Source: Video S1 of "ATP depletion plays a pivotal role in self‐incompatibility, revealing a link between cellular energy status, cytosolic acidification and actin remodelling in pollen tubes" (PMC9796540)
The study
Self-incompatibility (SI) is the recognition system by which flowering plants reject their own pollen. In the poppy Papaver rhoeas, a pistil protein, PrsS, interacts with a matching pollen membrane protein, PrpS. The authors put poppy PrpS into Arabidopsis thaliana pollen, grow the pollen tubes in liquid medium, add recombinant PrsS to induce SI, and examine the actin cytoskeleton, ATP levels and cytosolic pH.

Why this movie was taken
Earlier poppy work relied mostly on fixed, stained pollen tubes; this is live imaging of actin during SI. It shows one pollen tube of a 'rapid' line co-expressing PrpS1 and Lifeact-mRuby2, after SI induction with the matching PrsS1. Lifeact-mRuby2 labels filamentous (F-)actin, displayed in green. Confocal microscope, 100x objective; single panel, with the rounded tube end at the right. The printed clock runs from 00:00 to 11:56 (read as min:s), which over 180 frames is about 4 s per frame. Whether 00:00 is the exact moment of PrsS1 addition is not stated. Scale bar 5 µm.

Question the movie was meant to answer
Does the organisation of F-actin in the pollen tube change after SI induction, and if so how, where and when?

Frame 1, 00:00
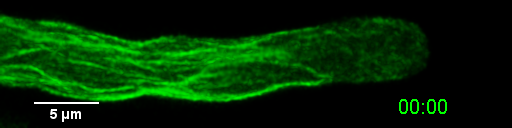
A pollen tube is a single cell that grows only at its tip, and F-actin supplies the tracks for that growth. In other pollen tubes, myosins haul organelles and wall-loaded vesicles along long shank bundles toward the tip, while short, fast-turning filaments near the apex help position vesicles for exocytosis. Formins, profilin, ADF/cofilin and bundling proteins keep this array in flux, under the control of calcium, pH and ATP supply.

This Arabidopsis tube carries poppy PrpS1, so matching PrsS1 should make it respond as if it were "self" pollen. In poppy, that recognition brings calcium influx, cytosolic acidification, growth arrest and actin depolymerisation followed by aggregation into foci. The movie asks whether, where and in what order F-actin is remodelled here.

For now the array still looks largely like that of a healthy tube. Continuous Lifeact-labelled bundles run lengthwise through the shank, thickest along one flank, and large foci are absent. They thin out or end roughly 8 µm behind the tip, leaving a dim, fine apical meshwork, part of which may be unbound probe. I see no distinct subapical actin fringe; SI may already have begun to act there, or the optical section may miss it. One frame cannot show whether the tube is growing.

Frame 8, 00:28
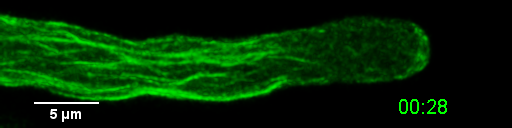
The tube is building F-actin at its apical cortex while most of the shank array persists. Until about 00:12 the apex holds only the dim meshwork. From 00:16 Lifeact signal strengthens along the membrane on the flank with the thickest bundle, then spreads around the dome, forming a patchy cap by 00:28 as the apical interior dims slightly. New filaments are probably being nucleated by membrane-bound formins, or short ones are surviving longer because severing has slowed. Inward relocation of existing filaments or a small focus shift could contribute, though the stable outline and stepwise spread argue against focus alone.

The tip has not measurably advanced in 28 s, so growth is probably arrested or very slow, and the cap is unlikely to be serving rapid extension. Shank bundles still shift and rebranch within seconds, and the thick flank bundle's front end pulled back about 3 µm, mostly by 00:08. Actin is therefore still dynamic. Whether the cap is an SI response or a passing fluctuation needs later frames.

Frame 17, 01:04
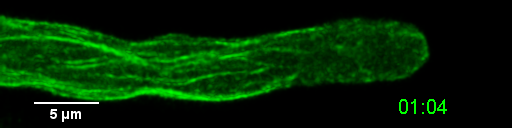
The apical cap proves short-lived: the tube dismantles most of it within about half a minute, leaving a thin, patchy cortical rim by 01:04. Assembly and disassembly are therefore both still running at the apex, and the cap at 00:28 looks more like one bout of turnover than the start of lasting SI accumulation. Around 00:40 to 00:48, short filaments appear in the apical region and a bundle on the thinner flank bends inward behind the dome, but this inward-curving end is gone by 00:52. Severing by ADF/cofilin is a likely cause, although filaments could also slide out of the optical section.

In the front shank, the dense central weave gradually opens into fewer, more separate strands, probably through a mix of filament loss and bundling. This might be an early SI effect, but long bundles persist along both flanks and no large foci have formed. The tip has still not advanced measurably, so actin turnover continues without visible growth.

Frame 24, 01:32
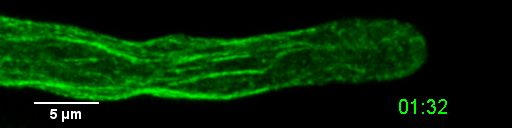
The tube is consolidating part of its front-shank array into a stronger bundle while still remodelling that bundle's leading end. A central bundle that was faint and broken at 01:04 becomes straighter, brighter and nearly continuous by 01:20 and persists to 01:32. Its blunt front stays about where it was, so it probably gains filaments by lateral capture and crosslinking, for example by villins or fimbrins, more than by lengthening. This favours bundling as part of the earlier opening of the weave, although a small shift in depth could also brighten it.

Beyond this end, a finer strand bends toward the opposite flank, forms a long arc behind the apex by 01:24, then becomes fainter and interrupted by 01:32. Either severing or movement out of the optical section could break it.

The remaining apical rim thins abruptly between 01:08 and 01:12, so most of the cap is now gone. A weaker patch returns near 01:28, which looks like another short bout of assembly. The tip does not advance, and no large foci appear: F-actin is still being reorganised, with no clear sign of SI-type aggregation.

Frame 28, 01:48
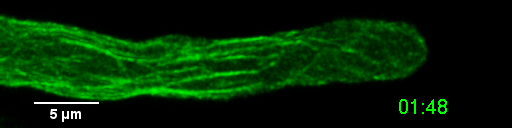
The tube is now extending longer actin strands toward its apex while the thick flank bundle loosens. The fine arc behind the dome stays joined to the central bundle's front until 01:36, breaks into a short remnant by 01:40 and is nearly gone by 01:44, which suggests severing. By 01:48 a new strand runs inward from the thinner flank to within about 6 µm of the tip, and a fainter one crosses the region diagonally. Their appearance within 4 to 8 s fits rapid elongation or myosin-driven sliding, though they could also have moved into the optical section.

Alongside the thick flank, the single dense bundle splits from 01:40 into a thinner inner strand and a diffuse, patchy cortical band, probably through partial unbundling. The central bundle keeps its position and front end, so crosslinking is changing locally, with no shank-wide collapse. The tip remains stationary and no large foci form, so SI-type aggregation is still not evident.

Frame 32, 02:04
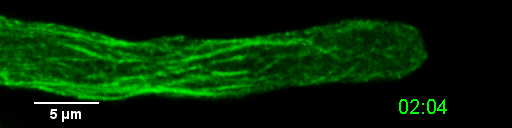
The tube is shifting its central F-actin toward the thinner flank, while the central bundle built up by 01:32 is breaking down. By 01:56, an oblique bundle from mid-shank joins the flank strand in a smooth path to about 5 µm from the tip. Lateral capture and crosslinking, or myosin-driven sliding, could bring these filaments together. The path does not last: by 02:04 its bright part ends about 9 µm back, with only a faint forked remnant beyond, so the leading end has probably been severed or disassembled.

The central bundle loses its connection to the rear from 01:56 and shrinks from about 6 µm to a bright rod of 2 to 3 µm, its front slipping back less than 1 µm. Cutting or unbundling from behind would explain this, though its rear could have tilted out of the optical section. Nearby strands also look shorter and patchier, possibly an early shift toward fragmentation, but the thick flank bundle persists, no large foci form and the tip stays put.

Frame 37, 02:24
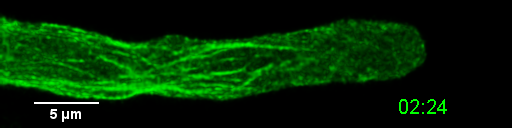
The tube is drawing its mid-shank F-actin into a crossing at the narrow waist, while filaments closer to the apex remain short-lived. An oblique bundle behind the waist keeps its angle until about 02:16. By 02:20 it runs more steeply across the tube toward the thick flank, and by 02:24 it meets the strands converging there, its rear end about 2 µm farther forward. Myosin-driven sliding followed by crosslinking could produce this, as could loss of filaments at the rear with extension at the front; movement in depth may contribute.

Near the apex, the forked remnant becomes a clearer strand bending inward at 02:08 to 02:12, then fades by 02:20, again suggesting rapid turnover. The thinner-flank bundle still ends about 9 µm back. The central rod persists and an oblique strand strengthens beside its front, so the earlier breakdown has not spread through the shank. The grainier signal at 02:24 is not yet good evidence for SI foci, as it appears in one frame and may reflect sharper focus. The tip remains stationary.

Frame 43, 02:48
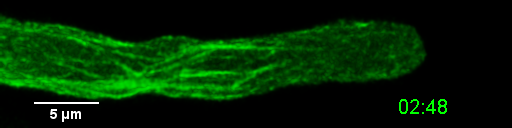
The tube is strengthening its F-actin crossing at the waist and partly rebuilding the central bundle that had seemed to be breaking down. From about 02:40, strands from mid-shank and from the thinner flank meet at a sharper V beside the thick flank bundle, where Lifeact signal becomes denser. Crosslinkers are probably joining filaments there, but the dense patch is still made of overlapping bundles, so it is not an SI focus.

The central rod again spans 4 to 5 µm by 02:48, gained at its rear, while its front keeps sliding slowly backward, about 2 µm in all since 01:20. The loss by 02:04 was therefore reversible, or partly reflected tilt out of the optical section. Myosin pulling or a slow cytoplasmic flow could move the whole bundle. Beside it, the broken oblique strand is nearly continuous from 02:36.

The thinner-flank bundle loses about 1.5 µm of bright leading end, by severing or a shift in depth. Short filaments in the dome at 02:44 are gone by 02:48. The tip has not advanced; since about 01:12 the dome has instead narrowed and drawn back about 0.3 µm, though its Lifeact signal has not faded, perhaps an early loss of turgor. Actin turnover continues without clear SI aggregation.

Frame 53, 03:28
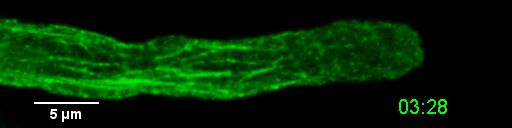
The tube dismantles the F-actin crossing at its waist and returns that region to a mostly lengthwise array. The V persists until about 03:08, its oblique arms fade by 03:16, and by 03:28 the dense patch has given way to a bundle running straight along the thick flank. The crossing was therefore a temporary meeting of bundles, as expected if crosslinks release and filaments are severed or slide apart; its failure to compact also argues against a developing SI focus.

Nearer the apex, the oblique strand thickens, lengthens forward by 03:08, then joins finer strands in a branched junction at 03:16 to 03:20. Most side connections are gone by 03:28, while its core remains. Filaments probably met and were briefly crosslinked, though those branches could also have left the optical section. The central rod's front hardly moves, suggesting local stabilisation.

The thinner-flank bundle dims, the apex stays finely speckled, and the tip does not advance: there is still no clear SI aggregation.

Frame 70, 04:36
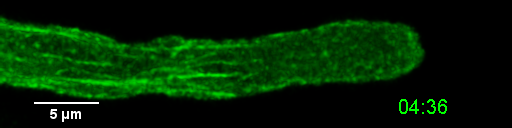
The tube is losing longer F-actin strands from its front shank, so the bundle-poor apical region now reaches about 12 to 13 µm behind the tip, compared with roughly 8 µm at the start. The oblique strand shortens to a curved fragment by 03:52, fades from 04:12, and is only a broken remnant by 04:36. As strands go, mean Lifeact signal falls by about 15% in the front shank and waist, while the fine, speckled signal of the apex rises by a similar fraction. Severing and depolymerisation that outpace regrowth would explain both, since short fragments and free actin can spread forward and Lifeact also binds monomer (PMC7717565). This fits the early actin loss known from SI, although a change in depth could contribute and earlier losses were reversed.

The loss is local: the central rod persists with its front almost unmoved, probably protected by crosslinking. At the waist, the thick flank bundle becomes thinner and patchier by 04:36. Opposite it, strands gather into a dense wedge around 04:12 to 04:24 but partly disperse afterward, so this was not a stable focus. Small puncta are slightly more noticeable in the shank, but too weak to call SI foci. The tip remains stationary.

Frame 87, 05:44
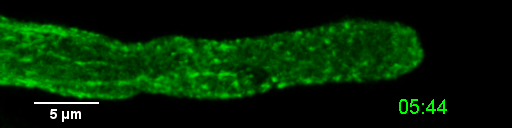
The tube is now breaking its remaining front-shank bundles into short pieces and puncta, the strongest sign so far of an SI-type change. From 04:48 to 05:32 strands around the waist and ahead of it become shorter and patchier, while the central rod stays intact. By 05:44 that rod is a dim, beaded remnant, and small Lifeact puncta dot the front shank and the cortex toward the apex. Severing by ADF/cofilin that outpaces regrowth is probable, perhaps helped by falling pH, which this movie does not report. Crosslinking may have delayed the rod's loss but did not prevent it.

The fragments are still mobile: along the thick flank ahead of the waist, several slide 1 to 2 µm toward the tip, so myosin or a slow cytoplasmic flow is still moving them. Bundles behind the waist thin and break up but remain lengthwise, so the collapse is further advanced toward the front.

The puncta may be early foci or simply filament fragments; their spread is sharpest in the last frame, so persistence must be tested. A rounded, Lifeact-poor area appears ahead of the rod from about 05:12 to 05:20, possibly an organelle or vacuole excluding actin. The tip remains stationary.

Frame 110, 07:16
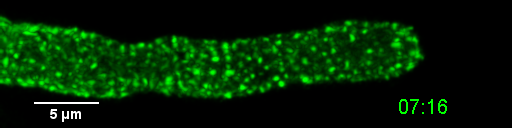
The tube has now converted most of its F-actin array into punctate foci, which is the SI-type aggregation that was missing earlier. The puncta of 05:44 were therefore early foci, at least in part: several keep their positions and brighten, unlike the short-lived strands before them.

The change sweeps through the tube in about a minute. Foci reach half their later number just ahead of the waist by 05:52 to 06:04, in the subapex and apex by about 06:00 to 06:16, at the waist near 06:20 and behind it near 06:50. There, long bundles give way to short, curved fragments from about 06:12 and to compact dots by 07:16, with one flank bundle partly surviving farthest back. The tipward slide of fragments stops by about 06:20, as the foci mature.

Severed filaments are probably being gathered locally into stable aggregates: in the front shank the signal between foci falls while the average holds. A similarly sudden switch from moving actin to still foci was reported at the cortex of another rapid-line tube (PMC7178406). In poppy, such foci carry ADF and CAP, and acidification promotes their formation, but neither is reported here. The scattered array could no longer support long-range transport, and the tip still does not advance.

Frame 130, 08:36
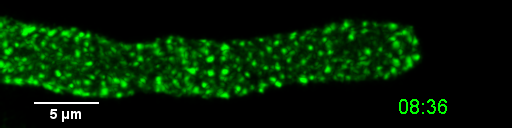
The tube is now holding and consolidating its actin foci, with no long tracks regrowing. Nearly all of the brighter foci can be followed for the full 80 s, whereas strands earlier appeared and vanished within seconds. Such stability supports true aggregation over transient fragments.

The foci are not fixed to one spot, however. Those throughout the shank creep together 0.2 to 0.4 µm away from the tip, while those in the dome barely move and the wall keeps its shape. Because neighbours move as a group, they are probably held in a shared network or gelled cytoplasm that is slowly contracting or settling. Fast, individual myosin-driven movement is no longer visible; falling ATP could contribute, but this movie does not report it.

Remodelling continues on a small scale. Near the waist, a diffuse patch condenses into a brighter focus by about 08:24, while a rod roughly 1 µm long, clear at 07:56 to 08:08, breaks into dots by 08:36. Severing and local gathering are therefore probably both still active. Farther back, the surviving flank bundle shortens into a compact patch and the fine texture becomes more punctate, so the rear is catching up with the front. The tip does not advance.

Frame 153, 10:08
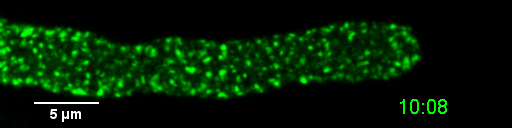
The tube is maintaining its actin foci, with slow local remodelling and no regrowth of long F-actin tracks. Several bright foci just ahead of the waist and the large patch on the rear flank stay recognisable over these 92 s, so the aggregates are now stable for minutes.

The rear is still converting residual filaments: a short strand, clearest around 09:08, resolves by 09:20 to 09:36 into two separate dots that persist to 10:08. Severing followed by compaction would explain this, although its middle could have left the optical section. Along the flank just behind the waist, Lifeact signal gathers into a brighter elongated patch, probably as neighbouring foci merge or recruit filaments.

By 10:08, foci near the waist outline a small ring, perhaps around an organelle, which is unlabelled. Cortical foci still line the dome, and the tip does not advance.

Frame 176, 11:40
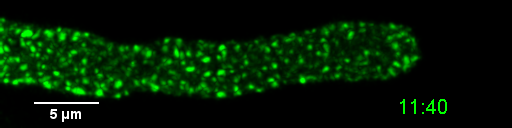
The tube is keeping its F-actin locked in foci while slowly compacting what remains between them. Most bright foci, including those just ahead of the waist, the rear-flank patch and the cortical dots around the dome, stay recognisable for all 92 s, with shifts of only about 0.1 µm.

On the flank behind the waist, a diffuse band is drawn into neighbouring foci by about 10:40, and these merge into one compact focus by 11:24 to 11:40. Local gathering and crosslinking are probably still active. Lifeact signal over the whole tube also falls by roughly a tenth, and apical foci dim along with the texture between them. This is not simple transfer of filaments into foci; bleaching, less probe bound or slow actin loss could each explain it. The small ring seen at 10:08 is gone by 10:40, so it was probably a chance arrangement of foci rather than a coat around an organelle.

No long tracks regrow and the tip does not advance. Unlike the early strand losses, aggregation shows no reversal within this recording; whether it is permanent cannot be judged.

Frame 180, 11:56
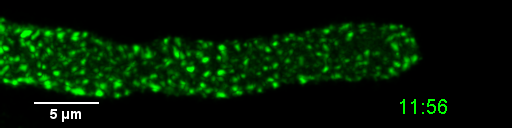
The tube does not visibly change its actin state in these last 16 s: F-actin stays locked in foci. The large rear-flank patch, the foci ahead of the waist and the cortical dots around the dome all hold their places, and small changes in their shape are no larger than frame-to-frame flicker. Behind the waist, a few rods just under 1 µm long also persist beside the patch and near the opposite flank, so the rear is not yet entirely converted to dots. They are probably crosslinked remnants of bundles. The tip remains stationary.

Over the whole recording, F-actin is lost first from the front shank (by about 04:36), fragments from about 05 to 06 min, becomes largely punctate by 07:16, then stays so for over 4 min. Severing followed by crosslinked aggregation best explains this order. It fits poppy SI, but one tube without an untreated control cannot exclude imaging stress, and growth had already stopped visibly before the array collapsed.

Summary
F-actin bundles normally carry myosin-driven cargo along a pollen tube, and a turning-over apical network guides vesicles for tip growth. This tube began with long shank bundles and a fine apical meshwork, but its tip never visibly advanced. Until about 03:28, F-actin stayed dynamic: an apical cap formed from 00:16 and was mostly gone by 01:12, and bundles slid, joined, broke and partly rebuilt within seconds. By 04:36, longer strands had been lost from the front shank while fine apical signal rose. The remaining bundles broke up from 04:48 to 05:44, their pieces still sliding tipward. Foci then formed within about a minute: ahead of the waist by about 06:00, in the apex by about 06:15, and behind the waist near 06:50. Sliding toward the tip had stopped by about 06:20. Foci persisted to 11:56 with only a slow, shared creep, and no long tracks regrew. Severing that outpaces regrowth, followed by crosslinked aggregation, probably explains this sequence, although neither was observed at the molecular level.

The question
Yes: F-actin changes from long bundles to scattered, stable foci. The movie answers how, where and when clearly for this tube. Frames at 00:00, 01:48 and 03:28 show filaments; 04:36 shows front-shank loss, 05:44 fragmentation and 07:16 widespread foci, which persist at 11:56. The change starts in the front shank, reaches the apex within seconds and the rear within about a minute, leaving a few short rods there.

Attribution to SI is only partial from this tube alone, which lacks a mismatched-PrsS or untreated control. Earlier work supports it: untreated tubes kept long bundles while growing, and in rapid lines foci usually appeared within 10 min of SI induction (PMC7178406). Times after PrsS1 addition are unknown here, so they may not equal response times.

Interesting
1. Growth is absent minutes before the array collapses, and the dome narrows and draws back about 0.4 µm by 03:52, 0.7 µm by the end. Arrest may therefore not require bundle loss, and turgor may fall. The early withdrawal is not a fading edge, because apical signal was not falling then. In the companion SI pH movie a non-growing tip also draws back, by about 3 µm, as the cytosol acidifies, whereas the untreated companion tube extends steadily. Test: image before and through PrsS1 addition with a membrane or wall marker.

2. The central rod outlasts its neighbours until about 05:44. Its front slid back about 2 µm before 02:48, then hardly moved for some two minutes. Crosslinkers may shield some bundles from severing. Confidence is moderate, as depth shifts matter. Test: image tagged villin or fimbrin in z-stacks, and repeat in mutants.

3. Foci last for minutes, yet shank foci creep together a few tenths of a micrometre away from the tip from about 07:00, while dome foci barely move. They are therefore probably embedded in a shared network rather than each pinned to the wall. Their stability is clear, its cause is not. Test: FRAP, organelle tracking, and ATP and pH sensors alongside Lifeact. A second actin probe would check for Lifeact bias, since cofilin and Lifeact compete for F-actin (PMC7717565).

